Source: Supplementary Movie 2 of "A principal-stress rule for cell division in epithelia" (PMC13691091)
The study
The authors grow epithelial monolayers on soft, bead-coated substrates, measure the traction forces the cells exert, infer the in-plane stress from them (Bayesian inference stress microscopy), and ask how cell shape and stress relate to cell division.

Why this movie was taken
It shows the stress measurement alongside the cells. Wild-type MDCK (dog kidney) cells, untreated, are filmed from near confluence. Bottom left: phase contrast, with clock (hours, minutes) and 80 µm scale bar. Top left: isotropic stress, the mean of the two principal stresses (red positive, tension; green to blue negative, compression; scale -2000 to 2000 Pa.µm). Top right: anisotropic stress, half their difference (dark blue 0, pale yellow 2000 Pa.µm), with red lines giving local principal stress orientation. Bottom right: colour bars only. All panels are stated to correspond. One frame every 5 min, 00:00 to 23:35.

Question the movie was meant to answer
What do the isotropic stress, the anisotropic stress and the stress orientation look like across the monolayer, and do they change over the day as the cells are followed?

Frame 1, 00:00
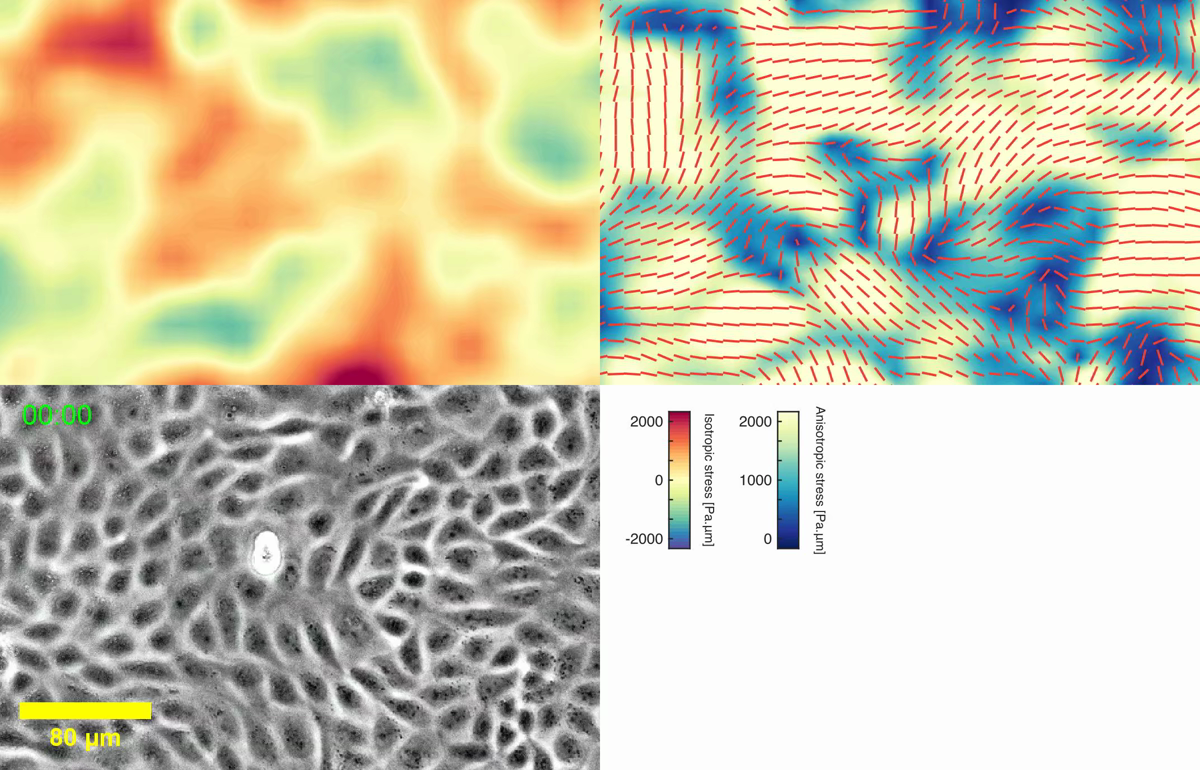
This MDCK monolayer is a sheet of kidney epithelial cells mechanically coupled to one another and to their soft substrate. In such epithelia, actomyosin generates contractile force, cadherin junctions pass it between neighbours, and integrin adhesions transmit it to the substrate as traction. The stress inferred from those tractions is what the sheet itself carries: its isotropic part says whether cells are pulled or squeezed overall, and its anisotropic part how strongly one direction dominates. The experiment asks how this stress and cell shape relate to division.

At the start the cells already form a nearly continuous sheet, but not a uniform one: compact polygonal cells adjoin streams of elongated cells and a cluster of small, crowded ones. One phase-bright, rounded cell could be in mitosis or dying and extruding; a single frame cannot decide. Stress is equally patchy. Tension prevails, with compressed pockets several cells wide, so loads are probably shared by groups. Anisotropy is near the top of its scale over much of the sheet, and the principal stress axis stays aligned across many cells. Between some differently oriented domains, anisotropy drops and the axis turns sharply; there stress is nearly equal in all directions, so its axis means little.

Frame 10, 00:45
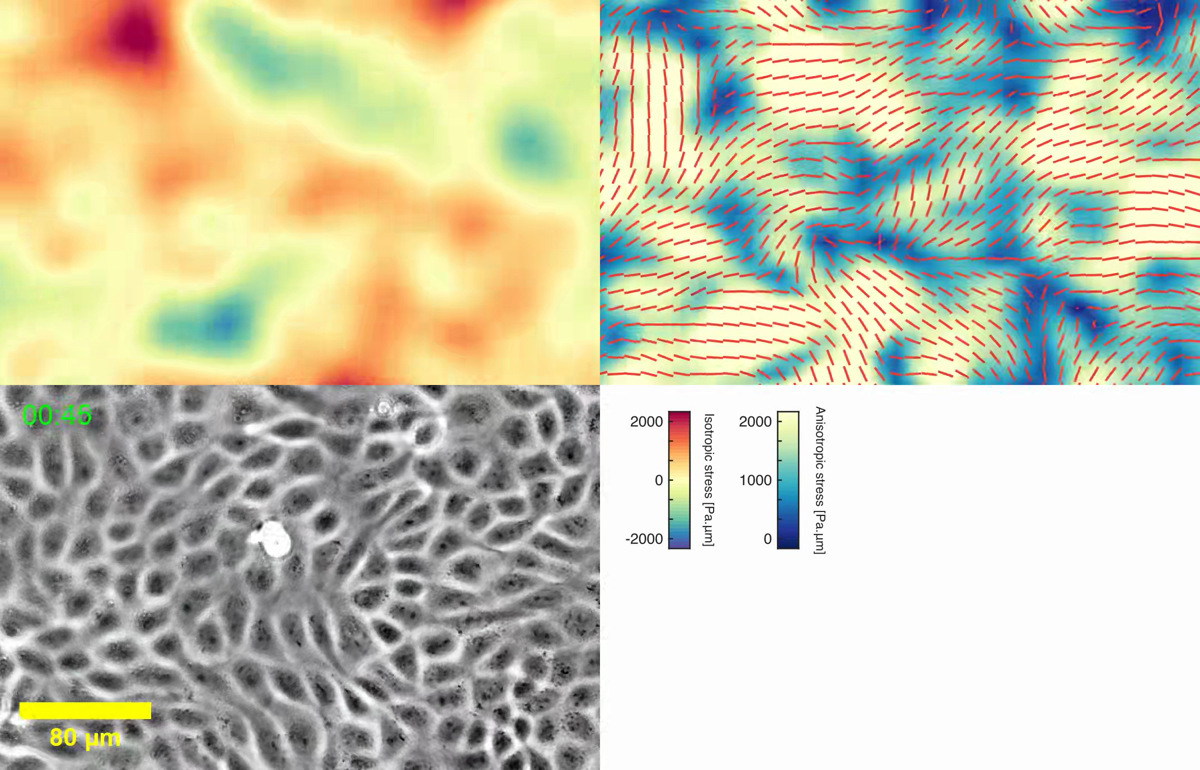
The sheet is redistributing its load gradually while keeping most of its stress pattern, as expected if groups of cells reorganise contraction and crawling forces over tens of minutes. The strongest upper tension focus persists, as do two compressed pockets, the lower one now slightly deeper. The upper compressed region stretches into a band joining a neighbouring small pocket, while tension at the lower edge falls. Anisotropy is less settled: in the centre, a small domain's stress axis tilts from steep to oblique as its anisotropy weakens, and the broad low-anisotropy zone beside it breaks into narrower bands. Cell outlines change less, so shifting forces probably contribute more than shape change here.

The rounded cell has become compact, uniformly bright and irregular, with a small protrusion and no daughter pair. That favours death or extrusion over division, though not conclusively. Near the upper edge another cell has rounded up with a bright rim, possibly entering mitosis.

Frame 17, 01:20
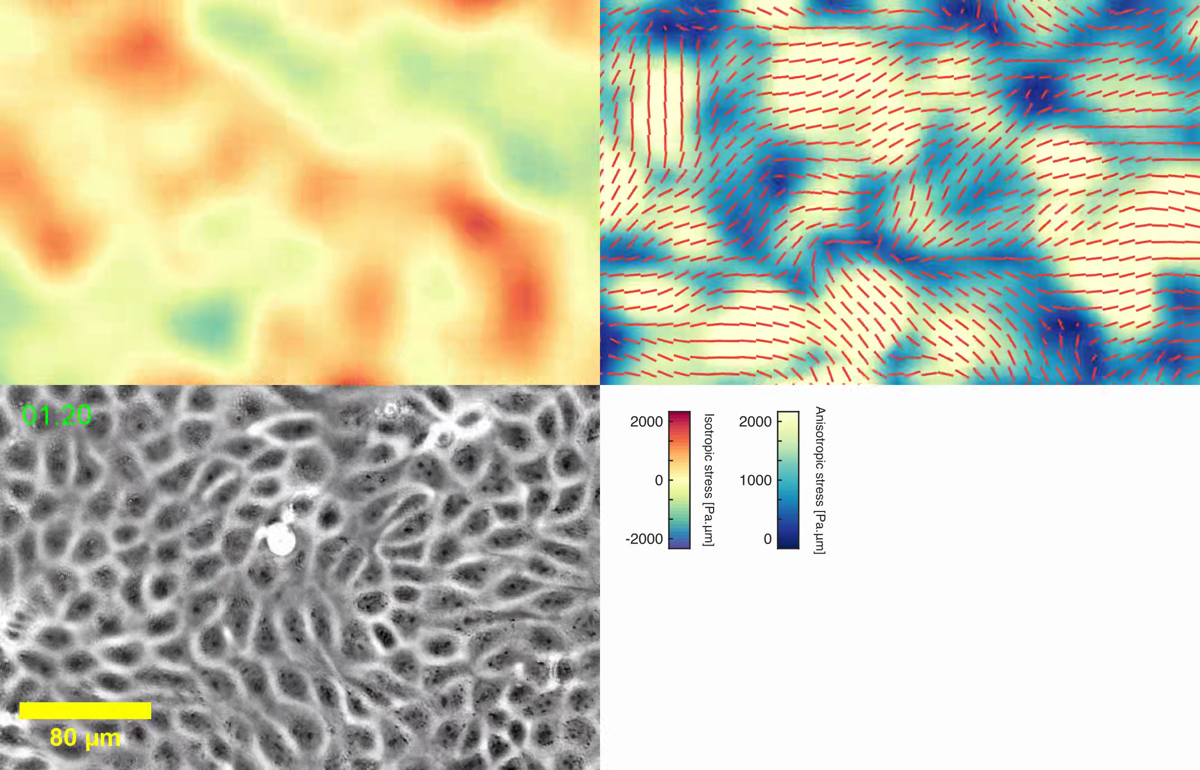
The sheet is shifting tension from one group of cells to another, so these load-bearing groups probably last about an hour rather than being fixed. The upper tension focus weakens, and both the lower compressed pocket and the upper compressed band become shallower. Meanwhile a curved zone of tension builds toward the right, strengthening mostly between about 01:00 and 01:10, and a smaller focus grows near the left edge.

In the upper part of the right-hand zone anisotropy also rises, with the principal axis running roughly along the local stream of elongated cells, so the added pull there is directional. Coordinated actomyosin contraction or opposing crawling forces could each produce it. Just below, separate low-anisotropy bands merge into one pocket, while the upper-left domain keeps its steep axis.

The rounded cell near the upper edge probably divides at about 00:55: a bright cleft splits it, leaving two small cells on either side that are still rounded at 01:20. Local stress falls from about 600 Pa·µm of tension at 00:40 to near zero by 01:10, as expected if a dividing cell loosens its hold on substrate and neighbours. Beside the compact bright cell, bright borders surround a neighbour that is narrowing and rounding, probably for mitosis. The bright cell itself shows no daughters.

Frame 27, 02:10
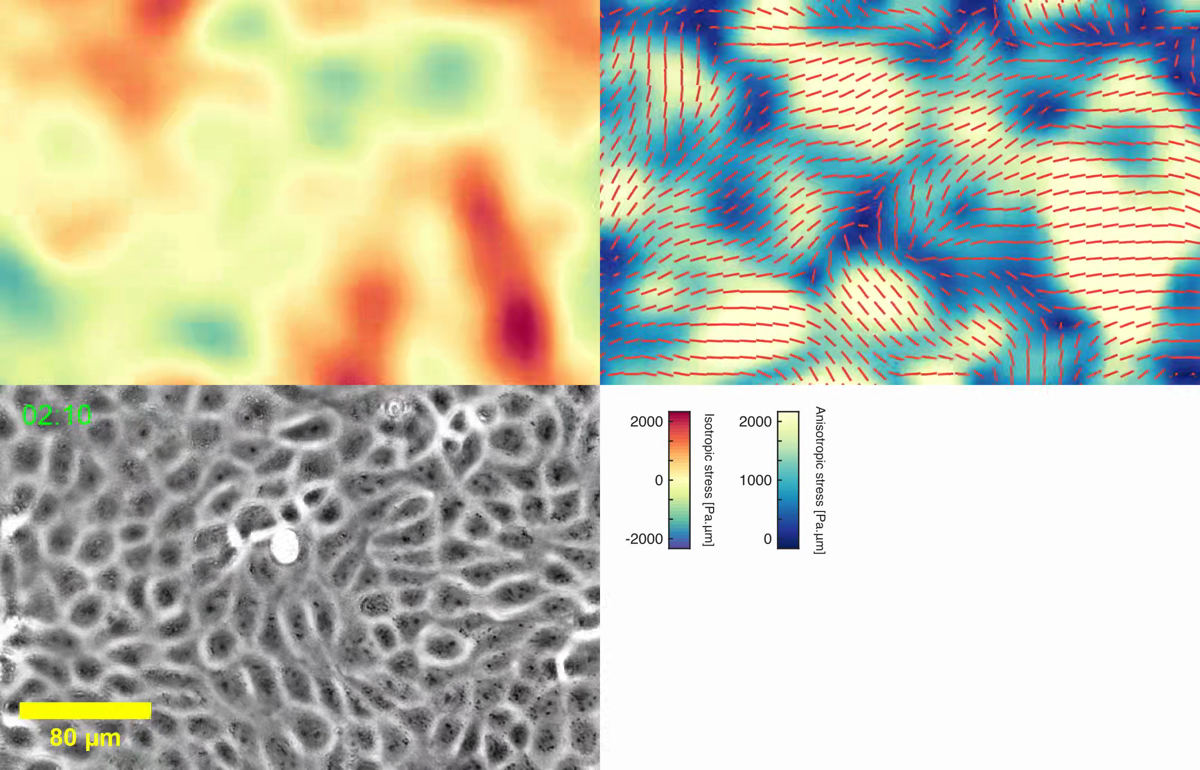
The sheet is concentrating tension in one group of cells while neighbouring groups unload. The curved right-hand zone straightens into a steep band whose lower end nears the top of the scale, mostly by 01:45, then holds. The principal axis crosses much of this band, along the elongated cells in its upper part, so neighbours on either side are probably pulling against each other. A lower-central tension zone strengthens later, while the left-hand focus fades and compression builds beside it. The upper compressed band gives way to separate pockets. The lower compressed pocket has lasted since the start, so my one-hour lifetime does not fit every group.

In the upper left, the steeply oriented domain loses anisotropy. A central low-anisotropy pocket grows where differently oriented domains meet, probably because their pulls balance.

Several cells divide. The rounding neighbour of the compact bright cell splits at about 01:25–01:35, another near the right edge at about 01:25, one at the upper edge at about 01:30, and one on the other side of the bright cell near 02:00. Each pair of small, dark daughters is separated by a bright border, so the bright material here marks new cell boundaries rather than debris. The compact bright cell itself stays undivided.

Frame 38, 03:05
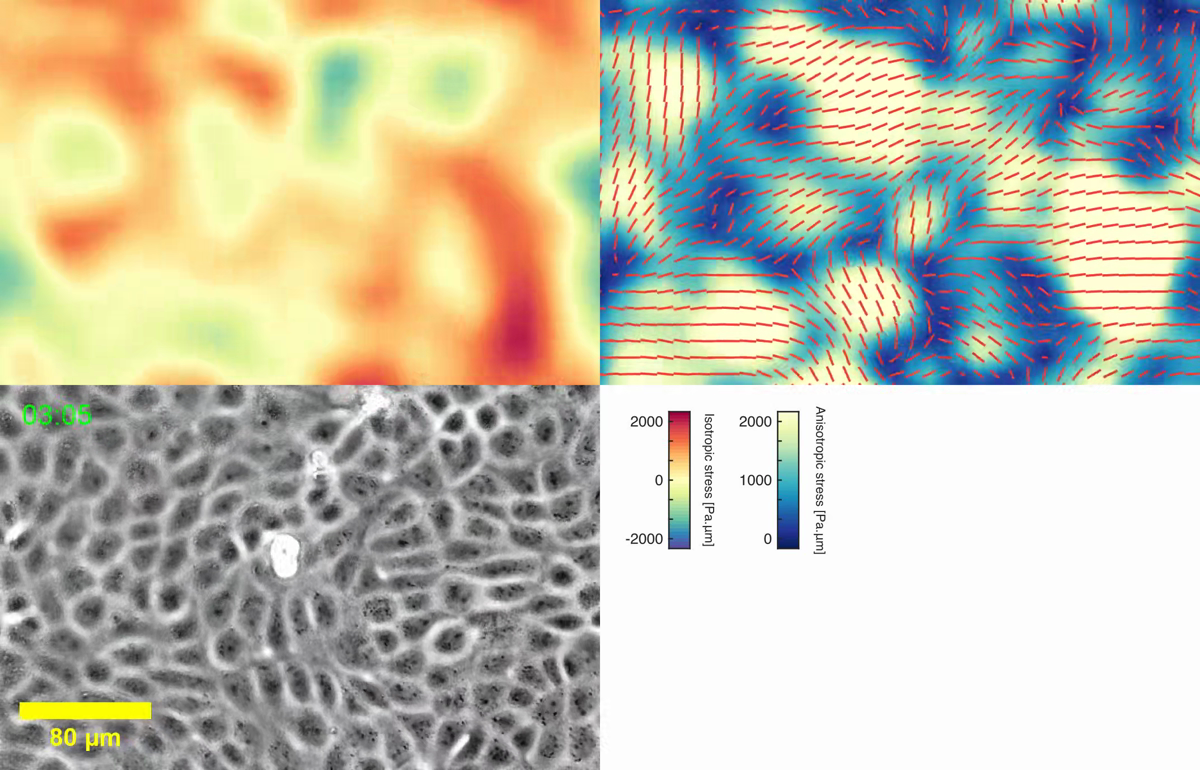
The sheet is spreading tension more broadly while its strongest pulling group persists. The right-hand band now curves at its upper end but keeps its strong lower focus, having lasted about 80 minutes since 01:45. The neighbouring lower-central zone weakens, the left-hand focus rebuilds, and the lower compressed pocket is nearly gone. New compression appears at the right edge.

In the centre, a steeply directed domain emerges within the low-anisotropy region, mostly after about 02:30, and the adjoining oblique domain turns steeper. Cells there were already elongated steeply, so stress may be building along an existing cell orientation, perhaps through aligned actomyosin or crawling forces. The upper-left steep domain also regains anisotropy, so its earlier loss was temporary.

Above the compact bright cell, a cell rounds up from about 02:20, looks granular and bright-rimmed by 02:35, then splits at about 02:50–02:55; one daughter is still a bright ball at 03:05. This is a mitosis, inside an upper compressed pocket that predates it. Stress there eases from about -750 to -350 Pa·µm as the cell rounds and returns to about -800 within 15 minutes of the split, so compression did not stop this cell dividing, and division was followed by renewed squeeze.

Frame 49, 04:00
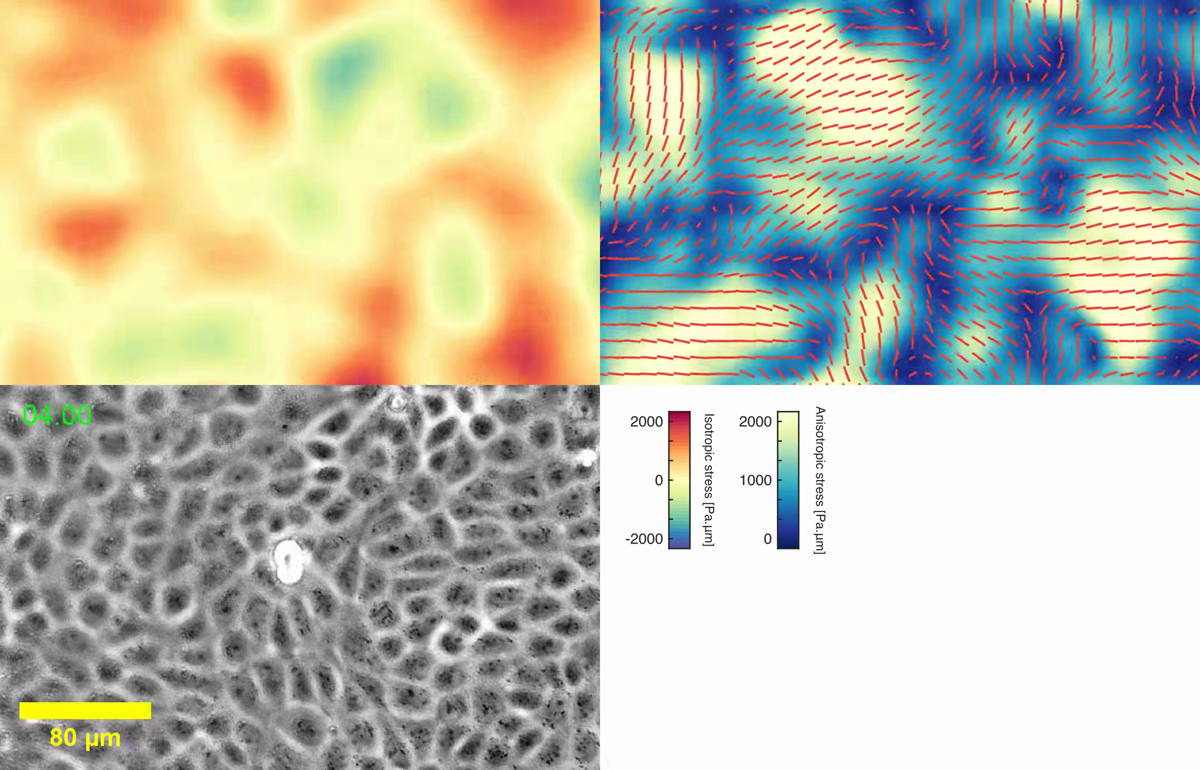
The sheet is breaking its dominant tension band into separate load-bearing groups. The middle of the right-hand band weakens sharply around 03:25–03:30, leaving its lower focus and an arch above a newly compressed pocket. The upper, left-hand and lower-central foci strengthen, and tension builds in the upper-right corner, where the principal axis turns steeper. The lower compressed pocket returns.

A cell in the weakening stretch divides just then. It splits at about 03:25 beside a larger, bright-rimmed rounded neighbour, and two small, dark daughters flank a bright border by 03:40. Local tension falls from about 890 to 210 Pa·µm in those 15 minutes, so division probably cut load transfer through this part of the band, although timing alone does not prove it.

The central steep stress domain disappears, mostly after about 03:40, although nearby cells remain steeply elongated. Elongation alone therefore does not sustain directional stress; active pulling has probably changed. In the upper compressed pocket, the two daughters of the cell that split near 02:55 flatten into dark, elongated cells on either side of a bright border by about 03:30. The squeeze stays deep around them, as expected when two cells occupy the room of one.

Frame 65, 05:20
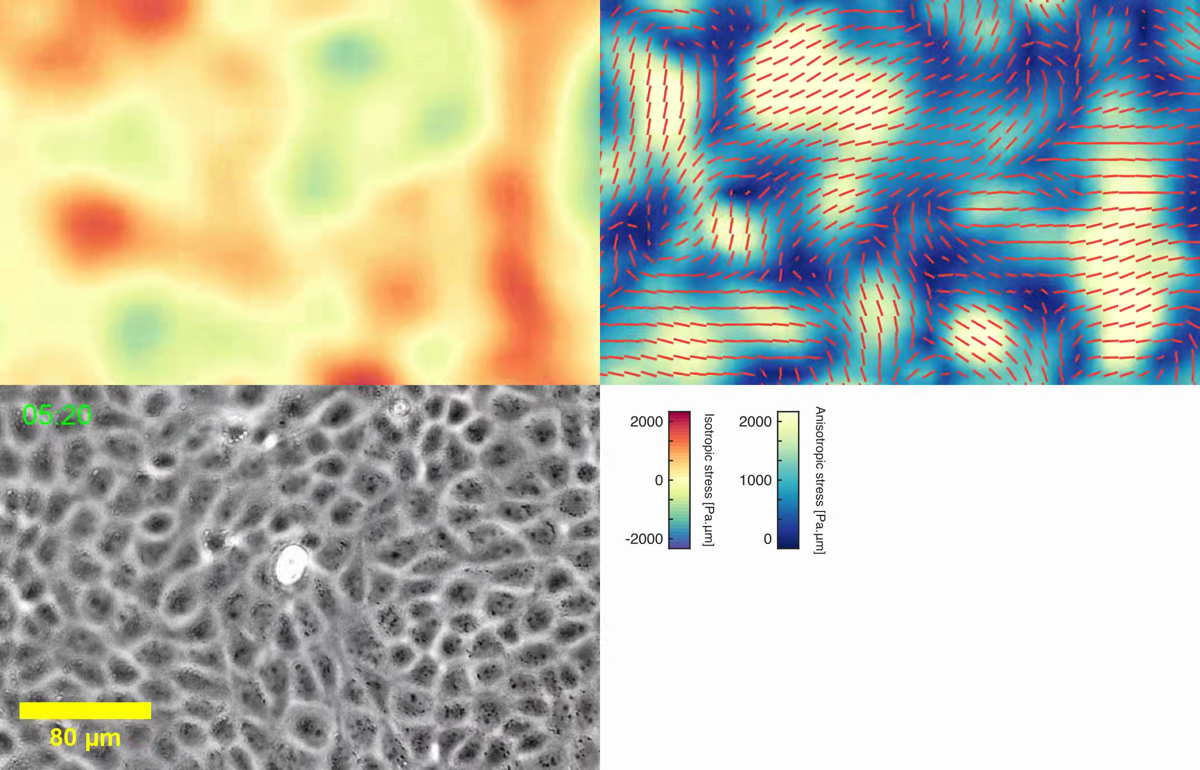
The sheet is rejoining its separated right-hand load groups. Compression between them fades, mostly between about 04:40 and 04:55, as tension forms a steep, continuous band. The earlier breakup was therefore temporary. High anisotropy extends up this band with a nearly horizontal principal axis, so cells are pulled mainly across it, probably by neighbours on either side. Within the former compressed pocket, the two daughters of the 03:25 division spread into ordinary polygonal cells with fainter borders. Daughters reattaching to neighbours and substrate may have helped restore the load.

Next to the persistent left-hand tension focus, a small steep domain emerges from about 04:40, showing that directional pulling can build locally. In the upper left, a granular, rounded cell visible from about 04:05 splits at 04:40–04:50, and local tension of about 600 Pa·µm is lost within 15 minutes. The upper tension focus lasts until about 05:05, then fades as two more cells nearby round up and turn granular at about 05:05–05:10, probably entering mitosis. MDCK cells are known to round by contracting their cortex and raising internal pressure (PMC4696517), so rounding could disturb load sharing, but the order is close. Meanwhile, the upper compressed pockets join, and the lower-left one deepens late.

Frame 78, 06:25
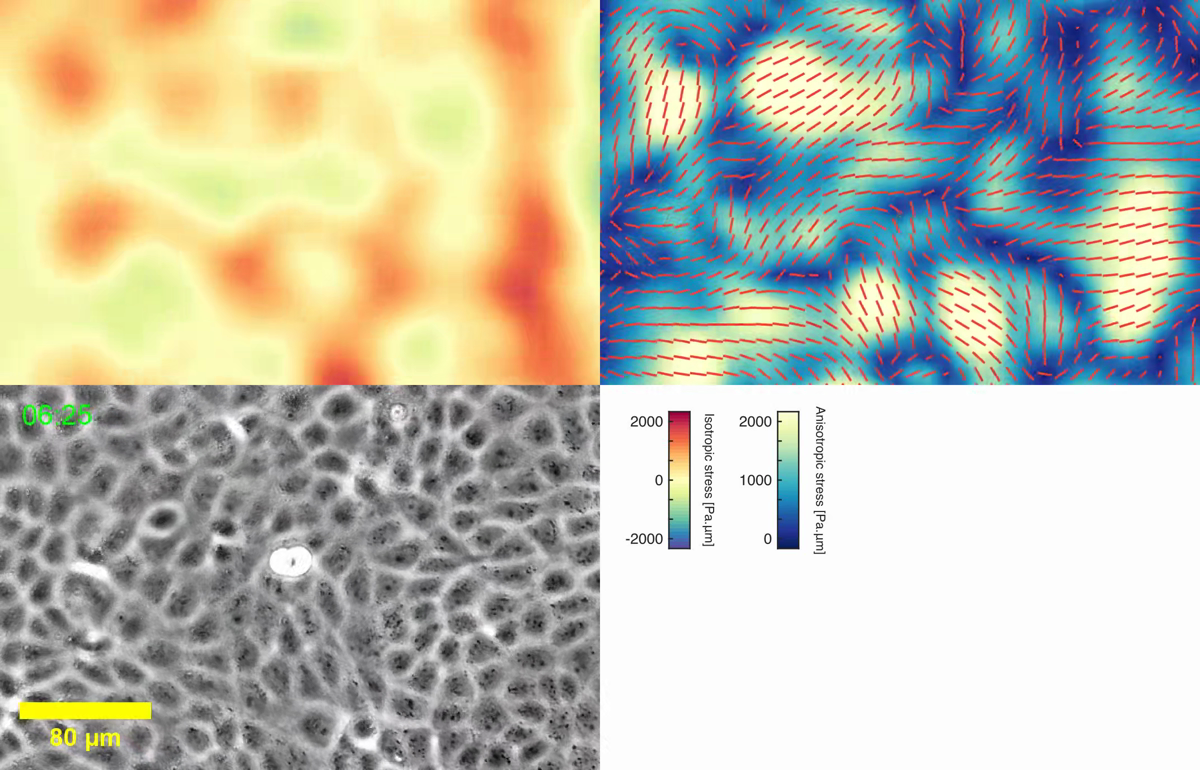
The sheet is easing its squeezed regions and replacing the strong left-hand pull with a chain of moderate load groups. The left-hand tension focus weakens after about 05:50, and its adjoining steep domain loses anisotropy, while a new focus strengthens nearer the centre. The joined upper compressed pockets become shallower, with moderate tension developing between remnants, and the lower-left pocket also relaxes. The right-hand band persists, though directional pulling fades in its upper part, so total tension and anisotropy can be regulated separately.

The two rounded upper cells divide at about 05:45–05:50, each leaving a pair of dark daughters on either side of a bright border, and tension at both sites falls to near zero within 15 minutes. A third cell divides on the left at about 06:20 after rounding for some 45 minutes, close to the failing left-hand focus.

In the lower centre, the oblique domain enlarges from about 05:50 beside a still steep neighbour. A rounded cell with bright borders is clear within or beside it by about 06:05, now most likely mitotic. The domain was already growing, so rounding probably did not initiate that change.

The long-lived bright cell becomes two-lobed by 06:25 but stays rounded and outside the sheet.

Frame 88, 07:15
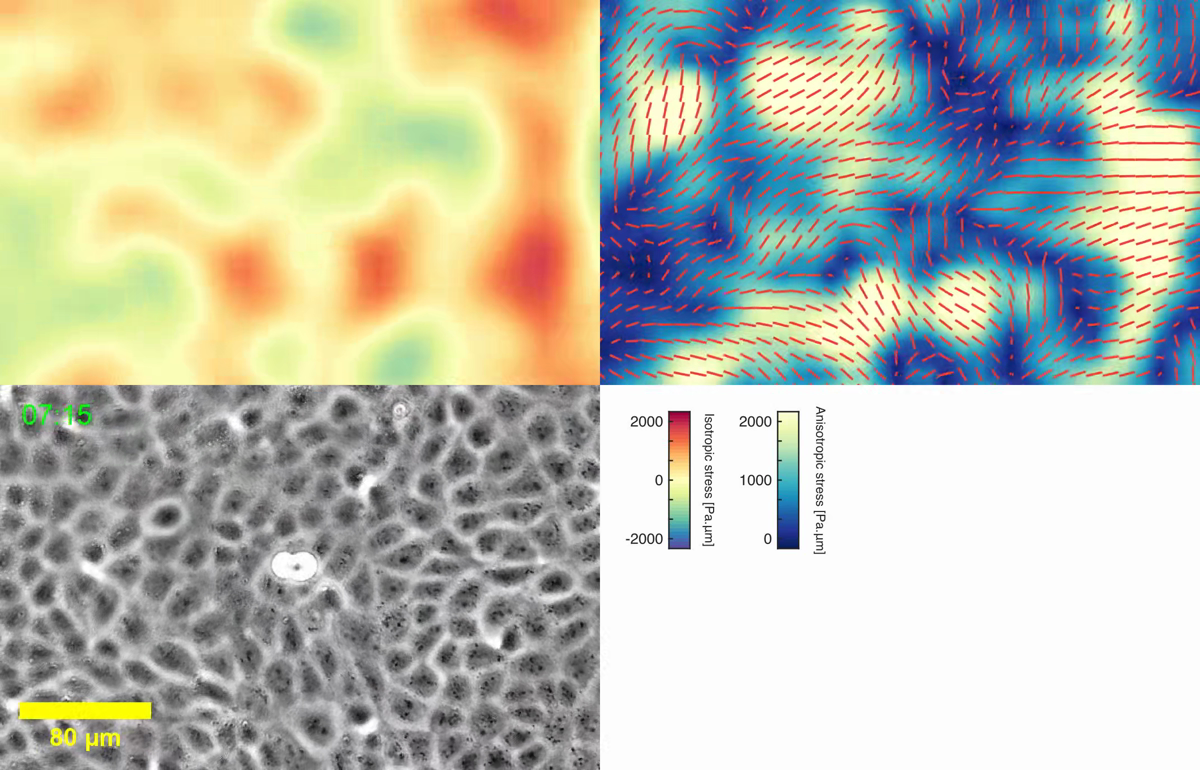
The sheet is concentrating tension into separate lower groups while the squeeze returns between them and higher up. The right-hand focus intensifies by about 06:35 and persists, and another strengthens near the lower centre, while the lower-edge focus is lost by about 06:50. Beside it a compressed pocket deepens, and upper compressed pockets deepen and spread, so their earlier easing was temporary.

The rounded lower-central cell divides at about 06:35, and by 06:45 a dark daughter and a smaller one lie on either side of a bright border. Tension there is still about 950 Pa·µm at the split and falls to about 100 within half an hour, so the lower-edge focus is lost after the division. Two more cells divide, one at lower left near 06:30 and one in the upper centre near 06:55; stress at the second turns from tension to compression by 07:10.

Directional pulling across the right-hand band rebuilds upward, mostly from about 06:50, without matching tension gain there: evidence again that the two are partly independent. The lower-central domains become linked by high anisotropy yet keep different axes, so neighbouring groups pull strongly without aligning. The two-lobed bright cell stays rounded and unintegrated, making delayed division less likely.

